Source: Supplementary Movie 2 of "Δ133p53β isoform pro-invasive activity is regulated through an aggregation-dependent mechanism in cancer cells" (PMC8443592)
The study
The authors study Δ133p53β, a shortened isoform of p53, in human cancer cells. They ask how the protein is distributed inside cells and whether partner proteins, including members of the related p63 family such as ΔNp63α, affect it.

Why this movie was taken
It is the ΔNp63α-alone condition in a set of three; the companion movies show Δ133p53β-EGFP alone and the two proteins together. The cells are H1299, a human lung cancer line with no p53 of its own, transfected with a plasmid for ΔNp63α fused to mCherry. Red is mCherry-ΔNp63α; grey is the transmitted-light image (DIC), showing all cells, transfected or not. Single panel, time-lapse stated as 5 to 40 h after transfection, 169 frames. The methods give 10 min between images for 16 or 32 h, which does not exactly match, so the frame interval is uncertain (about 12.5 min if the frames evenly span 35 h). No clock or scale bar is visible in the first and last frames.

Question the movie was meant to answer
When ΔNp63α is expressed without Δ133p53β, how is its signal distributed within cells, and does this change over time?

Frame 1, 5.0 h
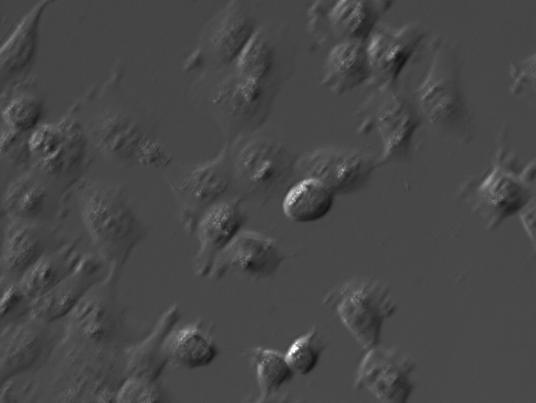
These H1299 lung cancer cells have no p53 of their own, so the ΔNp63α they are about to make will act without full-length p53 as a partner. ΔNp63α lacks the full N-terminal transactivation domain of p63 but keeps the DNA-binding, oligomerization and C-terminal SAM domains. In other work it forms tetramers, enters the nucleus and binds p53-family target sites, repressing some genes and activating others. The movie asks where mCherry-ΔNp63α settles when Δ133p53β is absent, and whether it stays there, which is the baseline for judging what the two proteins do together.

At 5 h no cell shows detectable mCherry, so transfected and untransfected cells cannot yet be told apart. Plasmid must reach the nucleus, often helped by nuclear envelope breakdown at mitosis, then be transcribed and translated, and the mCherry must fold and mature; probably too little has accumulated so far.

The culture itself looks viable and subconfluent: most cells are spread and attached, with granular cytoplasm around the nucleus and thin protrusions reaching into open space. One smooth, rounded cell is probably entering or in mitosis, although loosened adhesion after transfection could look the same. Two small, compact cells in contact may be recent daughters, but no division has been seen.

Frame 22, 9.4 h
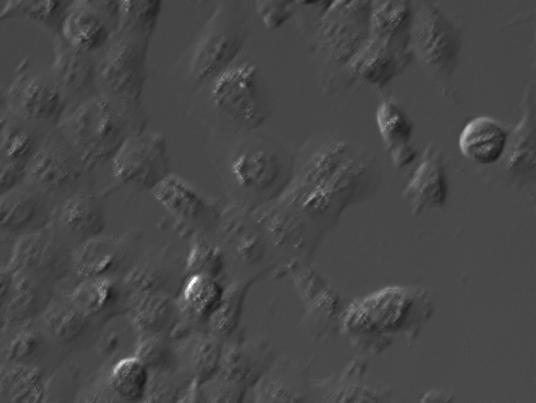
These H1299 cells are cycling and moving actively, but none has yet accumulated detectable mCherry-ΔNp63α, so the transfected cells are still hidden. Several cells rounded up and split into touching pairs within roughly the first hour and a half, and most of these daughters had flattened again by about 7 to 8 h. The rounded cell noted at 5 h was mitotic, since it had a chromosome plate one frame later and split by 5.4 h. A new round of division is under way: two neighbouring cells rounded around 8.5 to 9.0 h and split at about 9.0 and 9.2 h, and their daughters are already losing height. Another cell is now in metaphase: it is spherical, with a straight bar across it where the chromosomes are aligned.

These divisions matter for expression. In HeLa and U2OS cells, transfected plasmid is expressed only after mitosis, when it is enclosed as the nuclear envelope reforms [PMC8776997]. The lack of signal fits protein still building up or mCherry still maturing, though these cells may simply not carry plasmid.

Between divisions, cells spread, elongate and exchange neighbours, and one side of the field has become more crowded. The small, granular rounded cell there is one of the new daughters, not yet respread.

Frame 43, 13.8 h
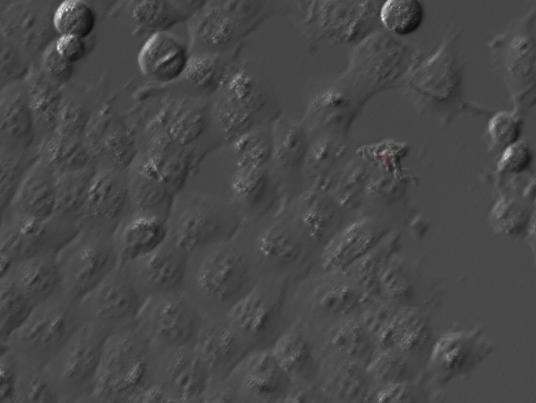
The H1299 population keeps dividing, and still no cell clearly expresses mCherry-ΔNp63α. The cell in metaphase at 9.4 h had split one frame later, by 9.6 h, and its daughters were flattening by about 10 h, so its spindle and cytokinesis machinery worked promptly. More touching pairs followed in other parts of the culture. At 13.8 h a large rounded cell shows a straight metaphase plate, and a close pair beside the open space comes from a cell that was rounded at 12.9 h and had split by 13.3 h. Another cell has stayed round since about 12.5 h without showing a plate. Division, spreading and migration together are probably what is closing the gaps into a more continuous sheet.

The first mCherry-channel signal appears by about 12.3 h, but it sits on a jagged fragment that shifts position between frames and has no evident nucleus or spread cell body. This is probably autofluorescent debris or cell remains rather than ΔNp63α in a living cell, although remnants of an expressing cell cannot be excluded. It therefore says nothing yet about where the protein localizes.

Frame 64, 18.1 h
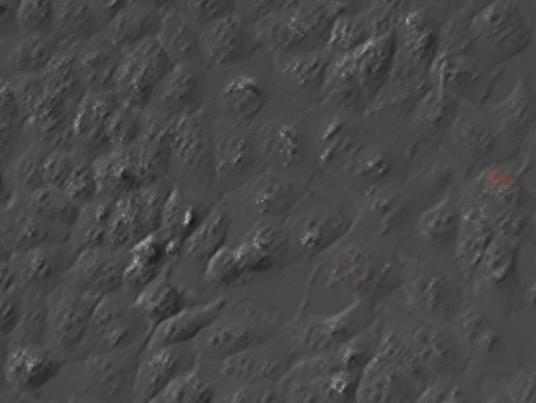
The first convincing expressing cell has now accumulated mCherry-ΔNp63α. Its signal is faint at 17.5 h and clearly stronger by 18.1 h, so detectable protein is building up within about half an hour. The signal forms one compact oval beside granular cytoplasm, with no visible halo through the cell body, so it is probably concentrated in the nucleus. That would fit nuclear import and retention on DNA, although DIC does not resolve the nuclear border and weak cytoplasmic signal could be missed. A second spread cell has a trace over its nucleus, near the detection limit, from about 17 h.

The earlier fluorescent fragment tumbled across the open space and was gone by 15.8 h, which supports loose debris.

Meanwhile still-dark neighbours kept cycling. The metaphase cell split by 14.0 h, others followed at 15.2, 16.0 and 16.9 to 17.5 h, and most daughters were respreading by 18.1 h. Not every division succeeded. One cell cleaved at 15.0 h but its halves had merged again by 15.8 h, suggesting that its furrow regressed. The cell round since 12.5 h showed no clear plate, blebbed at 16.0 h and flattened as apparently one cell by 17.1 h, which could be mitotic slippage or failed cytokinesis. Cells have also spread over much of the open space.

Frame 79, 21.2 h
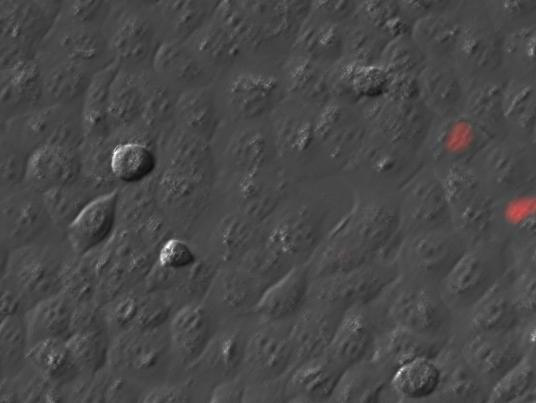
The H1299 cells are building up mCherry-ΔNp63α and keeping it in compact oval compartments, almost certainly nuclei. The first expressing cell brightens steadily, and a second, undetectable at 18.1 h, shows weak, mottled signal by 18.5 to 18.8 h and a strong oval by 21.2 h. Even as total signal rises, neither gains a clear cytoplasmic halo, so nuclear import and retention probably keep pace with synthesis. The mottling may reflect exclusion from nucleoli, but it is too faint to be sure.

The cell with only a trace at 18.1 h was a real low expresser: it rounded by 19.0 h with weak central signal, then divided at 19.8 h. The signal became two compact spots, one per daughter, about twice as intense as in the rounded mother, so both daughters inherit protein and probably gather it quickly into the reforming nuclei. Low ΔNp63α levels did not block this mitosis. The signal nearly vanishes as the daughters flatten, with only a trace left in one nucleus at 21.2 h.

Dark neighbours keep dividing too. One daughter from a 19.2 h pair is still rounded at 21.2 h, through slow respreading or failing adhesion.

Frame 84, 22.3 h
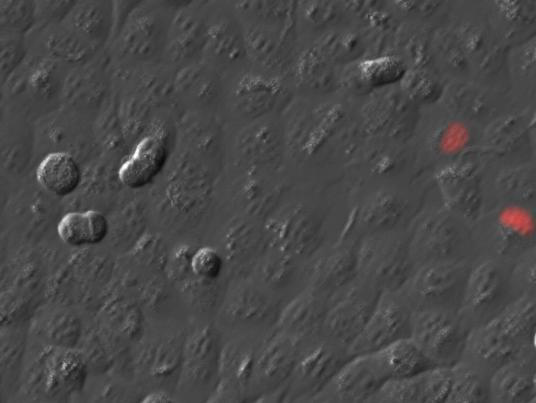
The two strong mCherry-ΔNp63α cells are still loading, but more slowly: mean nuclear signal rises by only about 10 to 15% over the hour, so synthesis now only slightly exceeds loss. Both keep the protein in compact, probable nuclei, with no visible cytoplasmic halo. The signal stays uneven inside each oval, which could reflect nucleoli or dense chromatin excluding the protein. One nucleus shifts and turns with its cell, and the signal stays inside it. The trace in the divided low expresser's daughters drops below detection after 21.7 h, probably through dilution and flattening, although both nuclei can still be followed in DIC.

The dark neighbours supply most of the action. Two rounded cells had divided by 21.5 h. One pair flattened quickly, while the other had irregular, blebbing surfaces until 21.9 h, then smoothed but stayed rounded. A tapered cell lost its visible nuclear outline around 21.7 h, rounded by 22.1 h and was bilobed with a cross-boundary by 22.3 h, consistent with rapid mitosis and cytokinesis. Another spread cell rounded and is probably in mitosis.

The small daughter, rounded since about 19.2 h, still has not respread, making failing adhesion or damage more likely.

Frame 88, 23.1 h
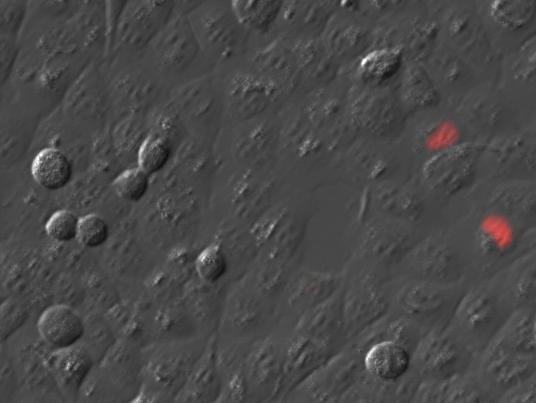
Both strong mCherry-ΔNp63α cells keep the protein inside the nucleus as that nucleus moves and changes shape. The brighter one is kidney-shaped, curving around a granular cluster, probably perinuclear organelles pressing into it; that cluster stays free of signal, which strengthens the nuclear reading. Their levels still creep up by about a tenth and no cytoplasmic halo appears. A very faint trace from about 22.5 to 22.7 h, beside a gap opening in the sheet, is not a new cell: its nucleus can be followed back to one daughter of the low expresser that divided at 19.8 h. Detectable ΔNp63α is therefore returning about three hours after that division, in the interphase nucleus.

Dark neighbours keep dividing. The bilobed cell had split by 22.5 h, with one daughter stretched and irregular until 22.7 h; both were round by 22.9 h, as cortical tension probably evened out after cytokinesis. The other rounded pair drew further apart. A spread cell rounded by 22.5 h and shows a metaphase plate from about 22.7 h, still unsplit at 23.1 h. Another rounded up by 23.1 h.

The long-rounded small daughter has become slightly tapered, so it may be reattaching rather than dying.

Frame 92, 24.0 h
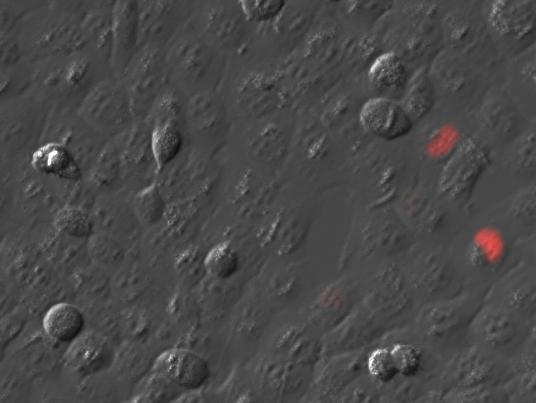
Both daughters of the low expresser that divided at 19.8 h are now building up mCherry-ΔNp63α again, with the same distribution as the earlier expressers. The trace beside the gap strengthens into a faint, mottled oval by 24.0 h. The sister nucleus, traced from the other half of that division, gains a fainter oval of its own, convincing only at about 24.0 h. Neither shows a cytoplasmic phase first, which suggests import keeps up from the outset, although weak diffuse protein would be invisible. The two strong nuclei hold steady, and the kidney-shaped one still excludes its organelle cluster.

Among dark neighbours, the metaphase cell kept its plate for about an hour, then split between 23.8 and 24.0 h into daughters with rough, probably blebbing surfaces. Two spread cells rounded and now show plate-like bars. One older pair flattened; another moved apart but stays joined by a thin strand, probably an intercellular bridge.

One smooth round cell, rounded for about two hours without a clear plate, abruptly became small, lobed and refractile by 24.0 h, suggesting death, though blebbing cytokinesis is possible. The long-rounded daughter is compact again, so reattachment is unconfirmed.

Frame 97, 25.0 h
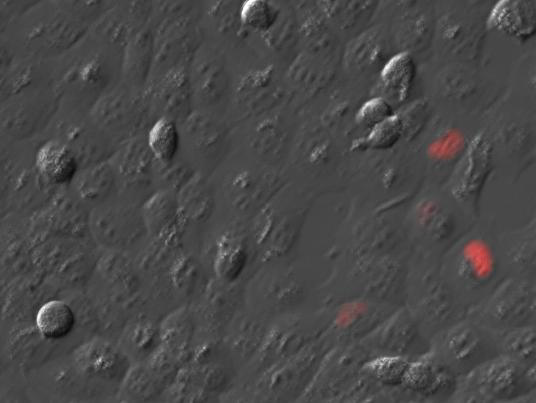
The two sister expressers are loading mCherry-ΔNp63α into their nuclei: the oval beside the gap roughly triples in signal through the hour and the weaker sister rises from near detection as well, still without a visible cytoplasmic halo. The weaker nucleus now shows signal around small dark spots, which supports exclusion from nucleoli, although DIC does not identify them. The two strong nuclei keep the same distribution but have stopped gaining, and the kidney-shaped one elongates slightly while its organelle cluster stays unlabelled. Nuclear retention therefore holds at both low and high expression.

Dark neighbours finish mitosis. One plate-bearing cell split by 24.4 h and its daughters were largely flat by 24.8 h; the other divided between 24.6 and 24.8 h. The earlier rough pair stopped blebbing and began respreading, probably as cortical contractility eased. The thin strand between the separated daughters disappeared, consistent with abscission or retraction.

The lobed, refractile cell did not die: it formed two lobes by 24.4 h, drew them back into one round cell by 24.8 h, and is losing height as if reattaching. After its long rounding, failed cytokinesis is the likeliest reading.

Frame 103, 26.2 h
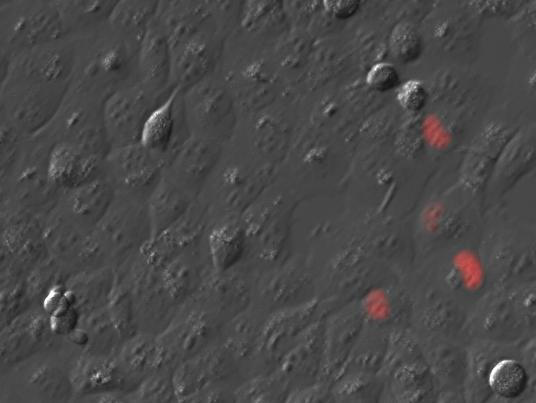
The expressing cells keep mCherry-ΔNp63α confined to the nucleus while those nuclei turn and bend, so retention does not depend on a fixed nuclear shape. The upper strong nucleus rotates and becomes bean-shaped, probably pushed by its cytoskeleton, and its signal turns with it. Both sister nuclei more than double their signal over the interval, consistent with continuing synthesis and import, but from different starting levels: the one near the gap stays about 2.5 times ahead of its weaker sister, which keeps its dark, probably nucleolar spots. No cytoplasmic halo appears in any of the four.

Dark neighbours keep dividing. A large round cell split by 25.4 h, several earlier daughters flattened, and a spread cell rounded fully by 26.2 h. Near the upper expresser, a cell rounded from about 25.8 h and had split by 26.2 h. One smooth sphere, round since about 23.1 h without a clear plate, abruptly became several lobes and blebs at 26.0 h; this could be apoptosis or blebbing cytokinesis, which a similar-looking cell survived earlier. The compact, long-rounded daughter has become granular and lower, favouring slow reattachment, while a separate daughter of the 21.5 h division has drawn out into a tapered cell.

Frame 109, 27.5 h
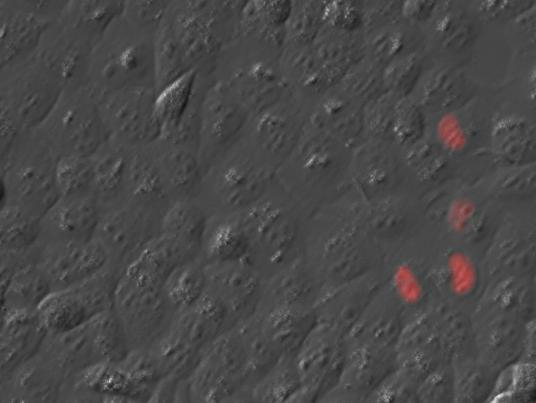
The four expressing cells still hold mCherry-ΔNp63α in their nuclei while moving through the sheet, again with no visible cytoplasmic halo. The stronger sister moves toward the kidney-shaped nucleus, mostly by 27.3 h; its own nucleus elongates and gains about 40% in signal. The weaker sister gains even more in proportion, about 60%, its dark spots surviving changes in shape, which favours a stable feature such as nucleoli. The kidney-shaped nucleus has begun to fade, by roughly 10%, so synthesis there no longer keeps up with loss. It straightens as its unlabelled organelle cluster becomes less tightly nested, supporting local mechanical indentation. The brief bright patch on it at 27.1 h was passing debris.

The lobed cell was not undergoing apoptosis: it drew its blebs together by 26.7 h, then flattened by 27.5 h. Because two main lobes became apparently one cell, as in the earlier case, failed cytokinesis is likely, though unproven. The large round neighbour split by 26.5 h into blebbing daughters that then began spreading, and the pair near the upper expresser flattened. The tapered daughter of the 21.5 h division starts to broaden.

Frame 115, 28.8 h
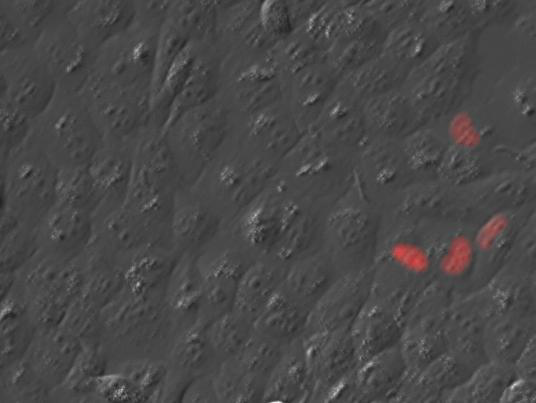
The expressing cells are now diverging in how much mCherry-ΔNp63α they hold, but not in where they hold it. The stronger sister passes the kidney-shaped nucleus at about 28.2 h and is now the strongest, and its weaker sister also gains nearly 30%. The two earlier expressers both lose about a tenth. Synthesis probably still exceeds loss in the recently divided sisters, while turnover or declining plasmid expression is winning in the older expressers. A change in focus or nuclear thickness could also contribute, but field-wide bleaching would not brighten two nuclei while dimming two. No cytoplasmic halo accompanies the dimming, so there is no sign of bulk nuclear export.

The lower three nuclei turn and draw together, and the weaker sister stretches into a narrow oval while retaining its signal. The brightest and the kidney-shaped nuclei now flank granular organelles with no clear border between them, but they arrived from well-separated cells, so a shared cytoplasm would require fusion, which no frame shows.

Dark neighbours mostly respread: the tapered daughter of the 21.5 h division flattens by about 28.3 h, and other raised cells broaden.

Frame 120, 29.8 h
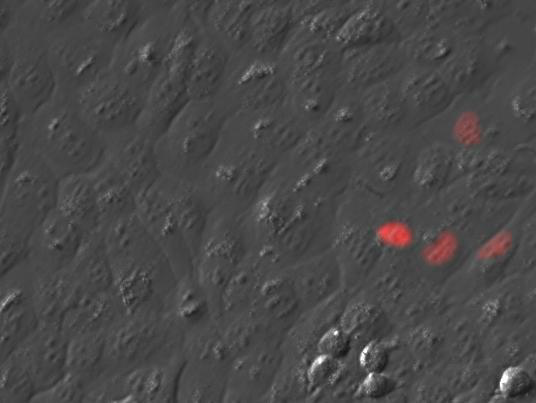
The four expressing cells keep mCherry-ΔNp63α nuclear while their levels keep diverging. The strongest nucleus gains about another fifth as it becomes a more compact oval, and its weaker sister rises by about a tenth, whereas the upper and kidney-shaped nuclei each lose about a tenth, again with no cytoplasmic halo; turnover probably now outpaces synthesis in those two, though focus could contribute. The brightest and kidney-shaped nuclei drift together, keeping their spacing and the organelle cluster between them. Their opposite trends confirm that they are fed by separate cytoplasms, since nuclei in one cell would import from the same pool. The weaker sister nucleus broadens slightly and separates from them.

Below them, two dark neighbours pass through mitosis almost in step, perhaps as sister cells. They round up between 29.0 and 29.2 h, one shows a metaphase plate at 29.4 h, and both have split by 29.6 h, much faster than the hour-long metaphase seen earlier. The four daughters are still rounded at 29.8 h. Another round cell at the field edge probably divides around 29.6 h.

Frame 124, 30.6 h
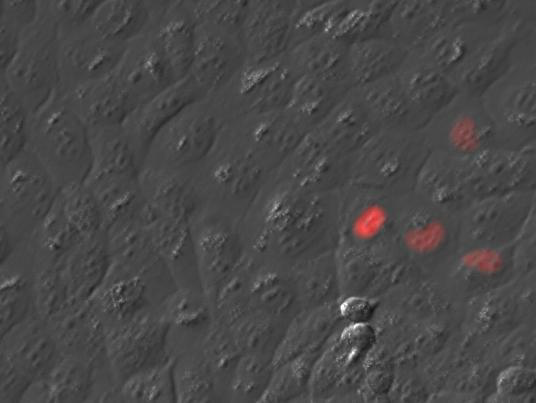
The expressing cells still retain mCherry-ΔNp63α in their nuclei as those nuclei turn, again with no visible cytoplasmic halo. The strongest brightens by about another tenth while it rotates, and its weaker sister below swings round, bends slightly and also gains a little. The kidney-shaped nucleus is clearly notched again where its unlabelled organelle cluster presses in, so that indentation is reversible, which fits local mechanical pressure. The cluster travels with this nucleus while the gap to the strongest one widens, so the organelles belong to the kidney-shaped nucleus's cell. The upper and kidney-shaped nuclei keep losing signal, each by a little over a tenth within the hour, with no sign that their decline has slowed.

Among dark neighbours, the four recent daughters lose their rounded form and largely respread by 30.4 to 30.6 h. Beside them, a raised granular cell rounds from 30.0 h, is a smooth sphere by 30.4 h and splits into two by 30.6 h. A faint band at 30.2 h may be its metaphase plate. The round cell at the field edge also flattens.

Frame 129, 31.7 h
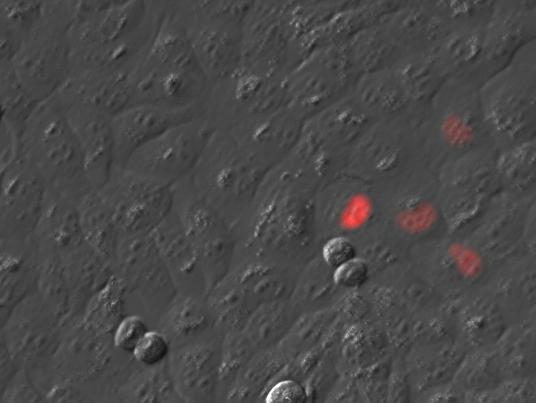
The expressing cells keep mCherry-ΔNp63α in their nuclei through another hour of turning and bending, with no visible cytoplasmic halo, while their levels drift further apart: the upper and kidney-shaped nuclei each lose about 15%, and the two sisters still gain 5 to 8%. The kidney-shaped nucleus now shows several small, rounded dark spots that persist between frames, further support for exclusion from nucleoli. The lower nucleus narrows at one end beside unlabelled granules, and its signal fills the deformed shape, so bending does not cause visible leakage.

Two dark neighbours divide almost together. Each shows a chromosome plate while still angular or teardrop-shaped, at 30.8 and 31.0 h, then rounds further; both split between 31.5 and 31.7 h. Chromosome alignment thus preceded full retraction, perhaps because crowded contacts release slowly. The pair that split at 30.6 h flattened by about 31.2 h.

The two earlier expressers have not divided since becoming detectable, about 14 and 13 h ago, and the two sisters have not divided again in the 12 h since their own birth. Such times are short enough to be ordinary interphases, so they do not show that ΔNp63α slows cycling.

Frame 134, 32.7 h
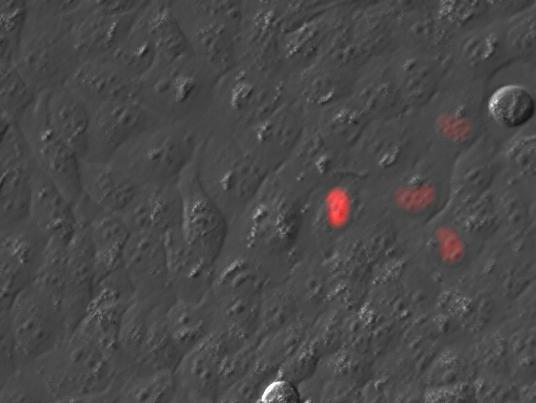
The strongest expresser now shows that mCherry-ΔNp63α is excluded from small spots even at the highest level in the field: two or three dark, probably nucleolar spots become clear as its nucleus lengthens and turns. The same pattern across strong and weak nuclei suggests that expression level does not override this internal organization. This cell also moves away from the kidney-shaped nucleus, which keeps its unlabelled organelle cluster. The lower nucleus, its sister, turns and becomes bean-shaped. Levels cross as the older expressers run down: the kidney-shaped nucleus loses another eighth and falls below the lower one by about 32.5 h, the upper one loses about 15%, and both sisters are now almost flat, so their synthesis and loss are nearly balanced. No cytoplasmic halo appears.

Dark neighbours complete one round of division as another begins. Both pairs that split by 31.7 h lose height around 32.1 h and are largely flat by 32.3 h, so readhesion is fast. Beside the upper expresser, a spread cell bulges at 32.3 h and is a smooth sphere by 32.7 h, probably entering mitosis. A refractile cell at the field edge stays rounded throughout; mitotic delay or failing adhesion could explain it.

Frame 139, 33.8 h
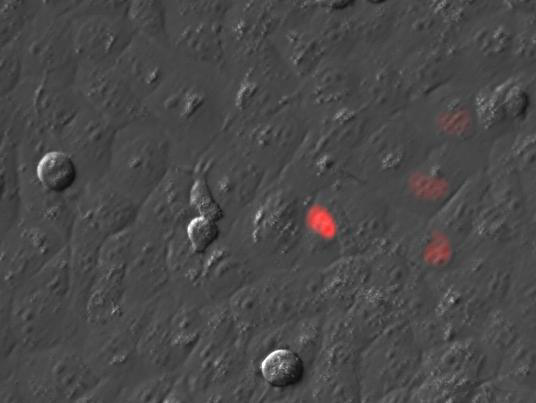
The expressing cells still confine mCherry-ΔNp63α to the nucleus, with no visible cytoplasmic halo. The strongest nucleus broadens around 33.3 h, showing its dark, probably nucleolar spots again, then lengthens as it turns; it now nears the display ceiling, so any further rise would be partly hidden. The lower nucleus becomes wedge-shaped without visible leakage and has passed its peak. The upper and kidney-shaped nuclei lose about a fifth of their signal within the hour, the steady decline expected if little new protein is being made.

Dark neighbours show how quickly mitosis can run here. A tapered cell contracts by 32.9 h, has a metaphase plate across its long axis by 33.1 h and splits along that axis by 33.5 h. By 33.8 h one daughter is already stretching along the old long axis. In other cells, retraction fibres orient the spindle and guide daughters back into the mother's footprint [PMC7614879]; that is probably happening here. Another cell rounds by 33.3 h and shows a plate at 33.5 h, while the round cell beside the upper expresser splits by 33.1 h and then flattens. The refractile cell shifts inward but remains round, with no clear plate, so delayed mitosis or weak adhesion remains possible.

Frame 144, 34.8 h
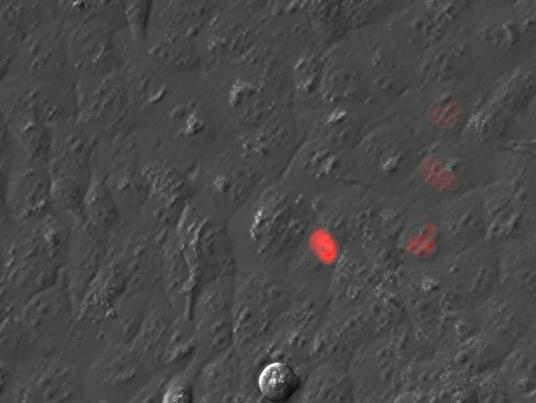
The expressing cells keep mCherry-ΔNp63α in the nucleus through stronger deformation. The lower nucleus is pinched from about 34.4 h into a broad body and a narrow lobe, and signal fills both without a visible cytoplasmic halo. Probably the cytoskeleton or neighbouring granular organelles are pressing on it, while the protein stays inside an intact envelope. The strongest nucleus broadens, and its dark, probably nucleolar spots show again; its level is on a plateau. The upper and kidney-shaped nuclei lose a further 15% or so, and the lower one about 6%.

Dark neighbours finish dividing and respread along old adhesion axes. The plate-bearing cell splits by 34.0 h; its daughters stretch out in line by 34.4 h and are nearly flat by 34.8 h. In the earlier pair, one daughter flattens into a granular patch while the other draws out into a long, thin process in the opposite direction, supporting guidance by retained adhesions.

The refractile cell has now stayed round for nearly four hours without splitting, much longer than most mitoses here, so mitotic arrest or failed adhesion is more likely than simple delay.

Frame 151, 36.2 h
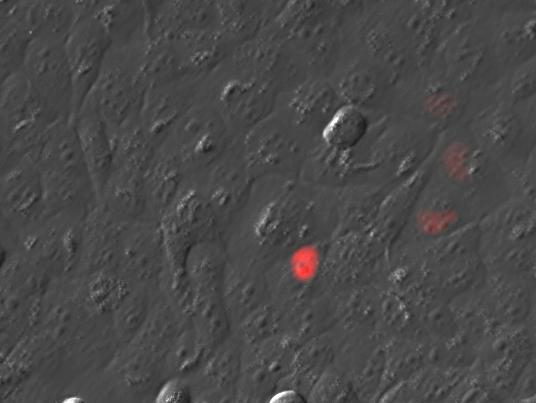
The expressing cells keep mCherry-ΔNp63α in the nucleus while the pinched lower nucleus recovers. Its narrow lobe merges into a bent, bean-like body by 35.4 h, then widens crosswise with a notch still beside granules. The earlier squeeze was therefore reversible, and no cytoplasmic halo appears, so the envelope probably stayed intact. The strongest nucleus rounds up but keeps its dark, probably nucleolar spots and its level. The other three fade clearly: the upper nucleus loses about a third of its signal, the kidney-shaped one a quarter and the lower one a fifth, probably through turnover, though focus could contribute. The lower nucleus has thus joined the decline several hours after the two older expressers, while its sister has not.

From 35.4 h a sharp border separates the strongest expresser from the kidney-shaped and lower nuclei, confirming that it occupies its own cell. No border is visible between the other two here, but they came from different cells.

Among dark neighbours, a flat cell swells into a teardrop by 35.8 h and is spherical by 36.0 h, consistent with mitotic rounding, though no plate is clear. The refractile cell is still round as it slips partly out of the field, its fate unresolved.

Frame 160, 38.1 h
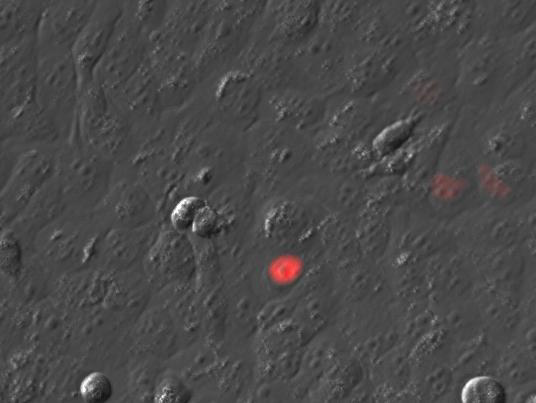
The expressing cells keep mCherry-ΔNp63α in the nucleus as levels continue to diverge. The strongest nucleus turns crosswise and holds its signal, with a dark, probably nucleolar spot still visible. The upper one fades almost to the detection limit without a cytoplasmic halo, which favours turnover, thinning or defocus over export. The kidney-shaped and lower nuclei turn and draw side by side, each about a fifth dimmer but still labelled.

Dark neighbours divide fast. The sphere from 36.0 h was mitotic: by 36.5 h it has split into rough, blebbing daughters that are nearly flat by 37.1 h. Another cell at the field edge rounds by 36.7 h and divides at about 37.1 h. Two more cells round between 37.1 and 37.5 h, one with a clear chromosome plate, and both split by 37.9 h; one pair stays spherical, while the other is already elongating by 38.1 h along the axis of the neighbouring cell border. Another cell rounds at the field edge. A smooth sphere reappears there, perhaps the long-rounded refractile cell; if so, drifting in and out favours weak adhesion.

